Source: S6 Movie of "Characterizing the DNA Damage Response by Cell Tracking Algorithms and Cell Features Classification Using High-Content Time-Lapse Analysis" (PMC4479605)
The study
The authors film living MCF10A cells, a non-malignant human mammary epithelial line carrying 53BP1-mCherry and histone H2B-GFP, before and after different X-ray doses given on the microscope, and follow the DNA repair protein 53BP1 in single tracked nuclei.

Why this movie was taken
It is one of three example cells given 200 cGy (2 Gy); other cells received 10 cGy. It is one small grey panel of a single nucleus, cropped from a larger field, centred and registered to remove nuclear movement. The grey signal is not labelled; it is presumably 53BP1-mCherry, which gathers into bright spots (foci) at DNA double-strand breaks. Each frame is a maximum projection of a z-stack (20X, 1.25 µm steps). There are 46 frames: 1-4 before irradiation, 15 min apart; 5-13 after it, 5 min apart (frame 13 at 45 min); 14-46, 15 min apart, ending 9 h after. No clock or scale bar is visible.

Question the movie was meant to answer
How is 53BP1 distributed in the nucleus before and after irradiation, and how do any foci change in number, size, brightness and position over time?

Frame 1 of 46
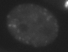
This is the nucleus of a living mammary epithelial cell, seen through what is presumably 53BP1-mCherry, a repair protein that scans chromatin until a DNA double-strand break gives it somewhere to hold. From other work, ATM kinase phosphorylates H2AX beside a break, MDC1, RNF8 and RNF168 follow, and the resulting ubiquitin mark on H2A, together with methylated H4, retains 53BP1 over a large stretch of chromatin. There it restrains the cutting back of DNA ends and favours end-joining. A focus therefore reports a standing pool of retained protein, kept up by continuous exchange, rather than the break itself. The experiment will deliver 2 Gy of X-rays, expected to make tens of breaks at once, and ask how this pool redistributes and recovers.

The nucleus is now unirradiated, and nearly all its 53BP1 is dispersed through the nucleoplasm, seen as an even, dim signal that thins over a rounded region, probably a nucleolus. Against this, a dozen or so weak spots lie mainly toward the nuclear edge, the strongest being a neighbouring pair beside the nucleolus-like region. These could be spontaneous breaks or 53BP1 bodies marking lesions inherited from replication stress; the faintest may be only uneven chromatin binding. Little protein is held in them, only about 2% of the nuclear signal, but the baseline count is not zero, so brightness will report the response to X-rays better than number alone.

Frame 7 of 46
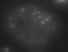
Fifteen minutes after the X-rays, 53BP1 is beginning to concentrate at discrete chromatin sites, but the response is still modest. By 5 and 10 minutes the nucleus shows little more spots than before irradiation; what rises is their brightness, with seven or eight strong spots instead of two to four and about 5% of the nuclear signal held in foci instead of 2%. Recruitment this early is plausible: in other cells 53BP1 starts to accumulate about two minutes after irradiation, with a mean time of about four minutes [PMC3408406]. Several spots in one interior sector now stand out, while most 53BP1 remains dispersed in the nucleoplasm.

Not all of these foci report the dose. The elongated one near the nuclear edge was present from the start and strengthened before irradiation, while the original pair beside the nucleolus-like region weakened, so the baseline itself was changing. Spots along the opposite edge, clear at 10 minutes, have vanished as the whole nuclear outline blurred; that is probably lost focus rather than repair, so the present count is a minimum.

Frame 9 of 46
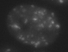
By 25 minutes the nucleus is retaining 53BP1 at many chromatin sites: roughly 30 foci are now distinguishable, several brighter than any at 15 minutes, and about 13% of the nuclear signal sits in foci, twice the share at 10 minutes. This fits continued spreading of the RNF168-dependent ubiquitin mark, which would add binding sites around each break. Foci along the far edge return by 20 minutes as the outline sharpens, supporting the earlier reading that they had been hidden rather than repaired.

The last five minutes are not recruitment alone. The two interior foci that dominated the dense sector at 20 minutes are no longer recognisable, while a bright interior focus, a streak beside the nucleolus-like region and a chain along the lower edge appear at once. Damaged chromatin seldom rearranges that far so fast, so the nucleus is probably being seen at a different depth, and different breaks are in focus. The count is therefore a sample of the damage rather than a clean peak. From other work, 2 Gy makes about 50–80 breaks, so some foci may hold several and others lie out of view. The branched patch at the edge could be neighbouring foci overlapping in projection, or true clustering.

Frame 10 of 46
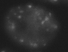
At 30 minutes the nucleus still holds 53BP1 at many damage sites, and the drop to about 20 distinguishable foci is probably not a wave of repair. In irradiated MCF10A cells 53BP1 foci are most numerous about half an hour after 2 Gy [PMC8103218] and then dissolve over hours, as the histone marks are removed. Here the pattern of foci resembles that at 10 and 20 minutes much more than that at 25 minutes: the bright interior focus, the streak and the lower-edge chain all go together, and the two interior foci of the dense sector are back. That is the behaviour of a nucleus seen again at its earlier depth, with the slightly softer outline adding some loss of focus.

Some recruitment probably shows beneath this. The focus at the upper nuclear edge and one near the nucleolus-like region are brighter than at 20 minutes, when the depth was similar. The two returned foci in the dense sector now appear joined by a thin bridge. They may be damaged domains drawing together or merely overlapping in projection, and one time point cannot establish fusion.

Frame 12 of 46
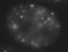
By 40 minutes the nucleus is still holding 53BP1 at its damage sites, and individual foci can now be followed. Several interior foci of the densest sector are visible again by 35 minutes and persist at 40, which supports the view that their fading at 30 minutes was a change of focus or depth, not repair. Most foci keep their places relative to one another, as expected if each is anchored to chromatin that moves only locally.

The clearest change is at the nuclear edge beside the nucleolus-like region, where from 30 minutes an irregular patch strengthens step by step into one large, bright focus. Continued 53BP1 loading or the gathering of neighbouring damaged domains could both do this, though a blurred halo means overlap in depth may contribute. The two bridged foci have not fused: each keeps its own peak while the bridge between them thins, so they may be linked domains or near neighbours in projection. About 14% of the nuclear signal now sits in foci, hardly more than at 25 minutes, so net recruitment seems to be slowing, with loss not yet evident.

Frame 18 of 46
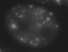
Between 40 minutes and two hours the nucleus holds a plateau: about two dozen distinguishable foci remain and the share of 53BP1 held in them stays near 10–14%, so loading and release are roughly balanced and there is no net sign of repair yet. The whole constellation also keeps its arrangement, so the damaged chromatin moves only locally.

Within this steady picture single foci differ. The upper-edge focus dims gradually over the period, and a small focus at the lower edge nearly disappears, while the large focus beside the nucleolus-like region brightens further. The first two may be early repair and removal of the ubiquitin mark, and the last a complex, clustered or heterochromatic site, which other work finds is repaired slowly. The hazy cluster in the dense sector also loses contrast, but blur explains that as well as repair does, and foci lying at different depths could diverge for the same reason.

Near the lower edge, a diffuse patch visible from about 60–75 minutes condenses into a distinct focus by 105–120 minutes. Local gathering of damaged chromatin or late 53BP1 loading could do this, as could movement in depth. The bridged pair stays linked without fusing, suggesting neighbouring damaged domains that move together.

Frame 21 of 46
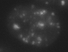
Between 2 and 2¾ hours the nucleus still retains 53BP1 at many break sites, and its clearest change is probably a shift in which depth is in focus, not a burst of repair or damage. By 135 minutes, in a single step, the dense sector's haze resolves into a row of foci and several more sharpen along the lower edge, while the bridged pair blurs away and the upper-edge focus fades. Another irradiated cell in the study also changes which foci are sharp at this time, and in this nucleus the change partly restores the pattern glimpsed at 25 minutes. At that depth 25–30 foci are again distinguishable, about as many as at 25 minutes, so little net loss of damage sites has yet been shown.

The slower changes are better candidates for biology. Two neighbouring interior foci draw closer and by 165 minutes form one bright, elongated focus. Damaged domains may be clustering, which other work links to 53BP1 self-association, though overlap in projection remains possible. The large focus beside the nucleolus-like region persists and its tail becomes distinct, making a wedge that suggests several domains within one slowly repaired site.

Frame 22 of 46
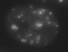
By three hours the nucleus still holds 53BP1 at most of the same damage sites, and what changes is mainly the shape of individual foci rather than their number. The whole constellation keeps its arrangement, so most damaged chromatin is still moving only locally.

Two neighbouring foci along the lower edge, separate at 165 minutes, now form one short bar, while the next focus along opens into a small ring and the patch beside it resolves into two or three spots. Apparent joining and splitting side by side suggests that several foci are groups of close damaged domains that shift or turn relative to one another, though small changes in depth could do the same.

The elongated interior focus stays single but bends, which modestly favours lasting association over chance overlap. The large focus beside the nucleolus-like region also persists. One of the paired foci at the far edge fades; this could be repair, but one time point cannot show it.

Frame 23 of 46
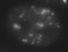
At 3¼ hours the nucleus keeps 53BP1 at most of the same sites, and neighbouring damaged domains are still rearranging locally. In the dense sector, two foci that were separate at three hours now form one continuous rod spanning their former positions, beside a focus that sharpens from haze. Because neither focus travelled far, this is more likely a bridge of 53BP1-marked chromatin, or a turn that overlaps them in projection, than long-range clustering.

The reverse also occurs. The ring at the lower edge opens into two spots, supporting the idea that some foci are groups of domains. The elongated interior focus becomes two unequal lobes, still joined: its domains remain associated, but evidently have not blended.

Weak foci near the upper edge on the nucleolus-like side and above the lower-edge bar nearly disappear. Repair is plausible, but the large persistent focus nearby also softens, so lost focus could contribute.

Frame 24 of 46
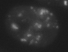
At 3½ hours the nucleus still holds 53BP1 at nearly all the same sites, so this interval shows local rearrangement within damaged regions rather than clear repair. The elongated interior focus loosens: its smaller lobe rounds up, its brighter lobe dims and broadens, and only a weak link remains. The domains probably stayed distinct while associated, and the lower peak could reflect the same 53BP1 spread over more area rather than its release.

The dense sector's rod likewise breaks into an irregular, lobed cluster, so last note's continuous bridge was brief or a projection overlap. Elsewhere the reverse occurs: the two spots from the opened ring blur into one streak, and the pair above the nucleolus-like region becomes a single hazy focus. Since both lose sharpness, defocus explains them better than fusion.

The lower-edge bar and the large focus beside the nucleolus-like region persist, consistent with slowly repaired, multi-domain sites.

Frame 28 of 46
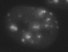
Between 3½ and 4½ hours the nucleus shifts toward fewer, larger 53BP1 foci, which is the best sign so far that some damage sites are being resolved while others persist. Small foci at the upper edge, above the nucleolus-like region and along the lower edge weaken over several time points, while nearby large foci stay bright. That suits completed repair and removal of the ubiquitin mark, though a slow change in depth could still contribute.

The lower-edge bar loses its inner lobe, which shrinks to a faint tail by four hours and then disappears, leaving one compact focus. Its domains evidently had separate fates. Meanwhile, the interior focus just above it enlarges and brightens inside a haze. It may be gathering neighbouring domains or still loading 53BP1, but no small focus is seen to join it.

The elongated interior focus closes into one bar by four hours, then blurs, so its earlier loosening was not lasting separation. The large focus beside the nucleolus-like region persists, lobed and bright, consistent with slow, clustered or complex damage.

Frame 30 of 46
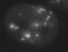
At five hours the nucleus is still moving toward fewer, larger 53BP1 foci. Two weak foci at the edge on the nucleolus-like side fade stepwise and are gone, as is one of the pair at the far edge, while the small focus above the nucleolus-like region stays visible. That selective loss suits completed repair and removal of the ubiquitin mark, though the lost foci are mostly peripheral, so a slight tilt could contribute.

The interior focus above the lower edge keeps brightening and becomes more compact, while its lower-edge neighbour dims slightly. No other focus is seen to merge with it, so it is probably loading more 53BP1 or drawing its own domains together; movement into better focus remains possible.

The large focus beside the nucleolus-like region draws out into a round body and a narrower, linked tail, supporting the idea that it holds several domains. A dense-sector focus also stretches into a rod, so persistent sites remain locally flexible.

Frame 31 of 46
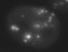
At 5¼ hours the nucleus keeps 53BP1 at its main persistent sites, while the damaged domains within and between them continue to shift locally. The focus beside the nucleolus-like region loses its contrast between round body and thin tail: its outer part reshapes but keeps its brightness as the tail thickens and gains signal, leaving a bent, two-armed bar. The site as a whole gains rather than loses 53BP1. That suits linked domains turning or loading further rather than separating, so the drawn-out tail was not the start of a split.

The bright interior focus gains still more peak brightness, and its lower-edge neighbour lies closer to it. They remain distinct, so the brightening still has no visible fusion behind it; continued loading, compaction or better focus remain possible. In the dense sector, the rod swings and becomes beaded, and the upper cluster pulls apart into clearer spots.

Weak foci at the upper and lower edges fade further, consistent with repair and mark removal, but one step cannot exclude defocus.

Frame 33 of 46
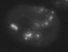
At 5¾ hours the nucleus is still losing weaker 53BP1 sites, while its largest persistent foci gain protein and reveal internal structure. The bright interior focus stretches by 5½ hours, then opens into a bent, two-lobed body with a lower peak, yet its summed signal does not fall. The same 53BP1 is thus spread over more area: several close domains were probably stacked in depth and are now turning side by side, though sharper focus may help resolve them. Its lower-edge neighbour comes almost into contact, in the last step only, and remains a separate lobe.

The upper-edge cluster and its small neighbour fade stepwise, which fits repair and mark removal. The small focus above the nucleolus-like region holds at 5½ hours and then nearly vanishes in a single step, so rapid dissolution and a change of depth are both possible. The elongated central focus also weakens while the next large focus in the row brightens and rounds up; repair could do this, but so could foci at unequal depths. The focus beside the nucleolus-like region gains about a third in signal, its two arms aligning into a rod, so its domains remain linked and probably still load 53BP1.

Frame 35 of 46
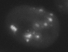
By 6¼ hours the nucleus holds 53BP1 at a few large persistent sites, while their damaged domains keep rearranging and minor sites come and go. The lower-edge focus still touches the bright interior body at 6 hours, then swings beneath it and leaves a clear gap, so their near contact did not lead to fusion. The body's two lobes close into a wedge, and the focus beside the nucleolus-like region bends, then becomes a shorter, thicker bar; both behave like linked domains turning together.

In the dense sector, the rod nearest the edge draws into a compact, brighter focus, while the bead farther along the row fades. The upper-edge cluster also loses its small companions, consistent with repair and mark removal. The elongated central focus, however, partly regains its signal, so its dimming at 5¾ hours was not lasting repair.

Two faint spots sharpen above and beside the bright body. They may be small domains emerging from its haze or shifting into focus; late 53BP1 loading is less certain.

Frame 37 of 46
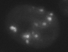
At 6¾ hours the nucleus keeps 53BP1 at the same few large sites, and the main activity is still rearrangement inside them, with little sign of new recruitment. The bright interior body resolves from a wedge into a compact, bright head and a dimmer tail, so its lobes had only closed up temporarily at 6¼ hours. The focus beside the nucleolus-like region curves and then hooks at its inner end without breaking, as expected of linked damaged domains on flexible chromatin. The lower-edge focus stays separate and lengthens.

Of the two faint spots that had sharpened near the bright body, the one above disappears by 6½ hours while the other remains weak. Such a brief appearance fits a small domain passing through focus better than sustained 53BP1 loading. The elongated central focus dims again over both steps, which is compatible with gradual repair, but its earlier recovery means depth cannot be excluded. In the dense sector, the brightest focus rounds up as its neighbour softens.

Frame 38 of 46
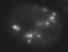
At seven hours the nucleus still holds 53BP1 at the same main sites, and the damaged domains within them are again changing their arrangement without joining or leaving. The hooked focus beside the nucleolus-like region resolves into a bright, round outer body and a smaller, dimmer inner lobe, still connected. It had a similar body-and-tail form at five hours, so this site probably contains at least two linked domains that keep turning relative to each other, rather than progressing toward a split.

The bright interior body changes the opposite way: its compact head lengthens and tilts while its tail gains contrast, so the 53BP1 signal is shared more evenly along a bent body. The lower-edge focus rounds up, showing that its lengthening was temporary, and stays separate.

The upper-edge focus dims and broadens, which could be early mark removal or defocus. The central focus becomes compact without fading further, weakening the case for its steady repair. A weak spot sharpens beside the dense sector's brightest focus, where faint signal already existed, so new damage is unlikely.

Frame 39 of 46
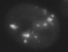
At 7¼ hours the nucleus still holds 53BP1 at the same main sites. The whole constellation and the nuclear outline turn together by about five degrees, as expected if damaged domains are anchored in chromatin; the nucleus itself may have rotated, or the image alignment may have shifted.

Beyond that shared turn, the large sites again change internally. The focus beside the nucleolus-like region loses its distinct inner lobe and becomes a tapered wedge, so its two-part form was temporary once more. The bright interior body does the reverse of its last change: 53BP1 signal concentrates in one bright end with a narrower, dimmer tail, resembling its 6¾-hour form. Such back-and-forth suits linked domains turning better than steady loading or release. The round lower-edge focus stays separate.

The upper-edge focus opens into a dim, curved pair of spots, so its earlier broadening partly reflected hidden domains. A row focus and a small interior focus weaken, which could be early mark removal or defocus, while the central focus sharpens, further weakening the case for its repair.

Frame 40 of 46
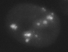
At 7½ hours the nucleus keeps 53BP1 at all its main sites, while the weakest sites lose signal. The constellation and outline turn back by about four degrees, almost exactly undoing the last turn and restoring the orientation of seven hours. Neighbouring foci are carried together both ways, so that displacement belongs to the whole nucleus or to image alignment, not to independent travel by the breaks.

Within the large sites, the focus beside the nucleolus-like region again shows a small inner lobe against its larger outer body, and the dense sector's brightest focus resolves into two joined lobes. The bright interior body's dim end regains signal. This repeated alternation still suits linked damaged domains turning relative to each other, without lasting fusion or separation.

The isolated spot at the upper edge almost disappears, as does the weak spot beside the dense sector's brightest focus. The small interior focus shrinks again and the outermost dense-sector focus dims. Repair with mark removal is plausible, especially where fading continues, but a change of depth could also carry small foci out of focus. The central focus persists, so its repair remains unsupported.

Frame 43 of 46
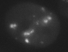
From 7½ to 8¼ hours the nucleus keeps 53BP1 at its large sites, but the bright interior site unfolds. By 8 hours an arm extends from its inner end toward the nuclear centre as the body loses its bright peak; by 8¼ hours the arm is a distinct, still-linked segment. Its tip lies where a faint streak existed earlier, so a folded or out-of-focus domain probably turned into view, although 53BP1 spreading along chromatin is possible. The small interior focus does not supply it: that focus fades in place, a better candidate for repair.

The focus beside the nucleolus-like region compacts, then resolves into two joined lobes, again suggesting linked domains. The lower-edge focus brightens markedly in the last step, through compaction, better focus or loading.

The central focus now weakens over two steps, reviving the case for repair. However, several faint spots emerge elsewhere over the same period, so changing depth could explain both better than new breaks.

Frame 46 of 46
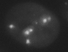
By nine hours the nucleus has resolved most of its visible damage sites but not returned to baseline: 53BP1 is concentrated at about six bright foci plus a weak central one, against roughly 30 at 25 minutes. The protein has not been released in step with the sites. About a quarter of the nuclear signal still sits in foci, twice the share at 40 minutes, and the nucleoplasm remains dimmer than before irradiation. In other work too, foci that survive X-rays grow in size and 53BP1 content [PMC7555951].

The upper-edge focus, which had partly recovered by 8 hours, fades over successive steps and is gone, so repair with mark removal is likely there. The faint spots seen at 8¼ hours also vanish, most by 8½ hours, fitting depth changes rather than new breaks.

The large sites now diverge. The two lobes beside the nucleolus-like region close into one compact focus whose summed signal falls by about a third, to well under half its level at 6¼ hours, so part of this long-lived site is probably resolving or lies out of view. The interior site keeps gaining signal as its arm shortens into a round focus against its body, and in the row the former brightest focus dims beside its brightening neighbour. The central focus dims, then persists, leaving its repair unresolved. Survivors may be slowly repaired or clustered breaks, although 53BP1 retention may outlast rejoining.

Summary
53BP1 scans chromatin and, according to other work, is held beside double-strand breaks by an ATM- and RNF168-dependent ubiquitin mark together with methylated H4. Each focus therefore reports retained protein around damage, kept there while the marks last. Before irradiation, nearly all 53BP1 was dispersed, with a dozen or so weak spots mainly near the nuclear edge. After 2 Gy, spots brightened by 5–10 minutes and clearly outnumbered the baseline by 20 minutes, reaching roughly 30 at 25 minutes. Counts at 15, 25, 30 and 135 minutes were shifted by focus or depth, and some 25–30 foci were still distinguishable at 2¾ hours. From about 3 hours weaker foci faded, to about 14 at 5 hours, 12 at 6 and 7 at 9. Meanwhile the share of signal in foci rose, from about 2% before irradiation to 12% at 45 minutes and about 30% at 7 hours, then slipped to about a quarter, while the nucleoplasm dimmed. Large foci repeatedly stretched, split into lobes and closed again, as expected of linked damaged domains turning on flexible chromatin. Most sites had probably been resolved by the end, leaving slowly repaired or clustered damage, although 53BP1 may outlast rejoining.

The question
The movie answers this partly. Distribution is clear: 53BP1 is mostly diffuse before irradiation (frame 1), concentrated at many small foci after it (frames 9 and 18), and held in a few large, bright foci later (frames 28, 37 and 46). Number rises to roughly 30, then falls to about seven. Most surviving foci are larger and brighter, with changing shapes, though the one beside the nucleolus-like region loses over half its signal after 6¼ hours. Positions shift mainly locally; a shared turn of about five degrees at 7¼ hours is undone by 7½ hours (frames 38–40) and may be an alignment effect. Exact counts, fusion and individual repair times remain uncertain, because depth changes hide foci and projection overlaps them. A cell given 10 cGy in the same study showed only a few foci, but single cells cannot establish dose dependence.

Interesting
Large foci alternate between one body and joined lobes, notably beside the nucleolus-like region (frames 28–46). They may contain several linked break domains; in super-resolution work, loosely shaped 53BP1 foci change shape and hold subcompartments [PMC12461648]. I am moderately confident; fast three-dimensional super-resolution imaging with γH2AX would test this.

Survivors gain 53BP1 as minor foci disappear and the nucleoplasm dims by about a quarter, while the nuclear total stays roughly constant (frames 18–40). Sites may compete for limited 53BP1 or RNF168, so that resolved breaks free protein for persistent ones. Other work reports that unbound 53BP1 is degraded after irradiation [PMC4206297], which could also dim the nucleoplasm, and clustering or focus could enlarge survivors. Growth of surviving foci is known after X-rays [PMC7555951]; my confidence in competition as the cause is low to moderate. Measuring total, nucleoplasmic and focal 53BP1 in three dimensions, with RNF168 overexpression or added 53BP1, would test this.

A long-lived large focus lies where a weak pair existed before irradiation (frames 1, 18 and 46). An inherited lesion or hard-to-repair chromatin might predispose this place, but the pair weakened before the dose and coincidence is possible. Confidence is low. Comparing late foci with prior spots across many nuclei, against randomised positions and with nucleolar and heterochromatin markers, would test this.

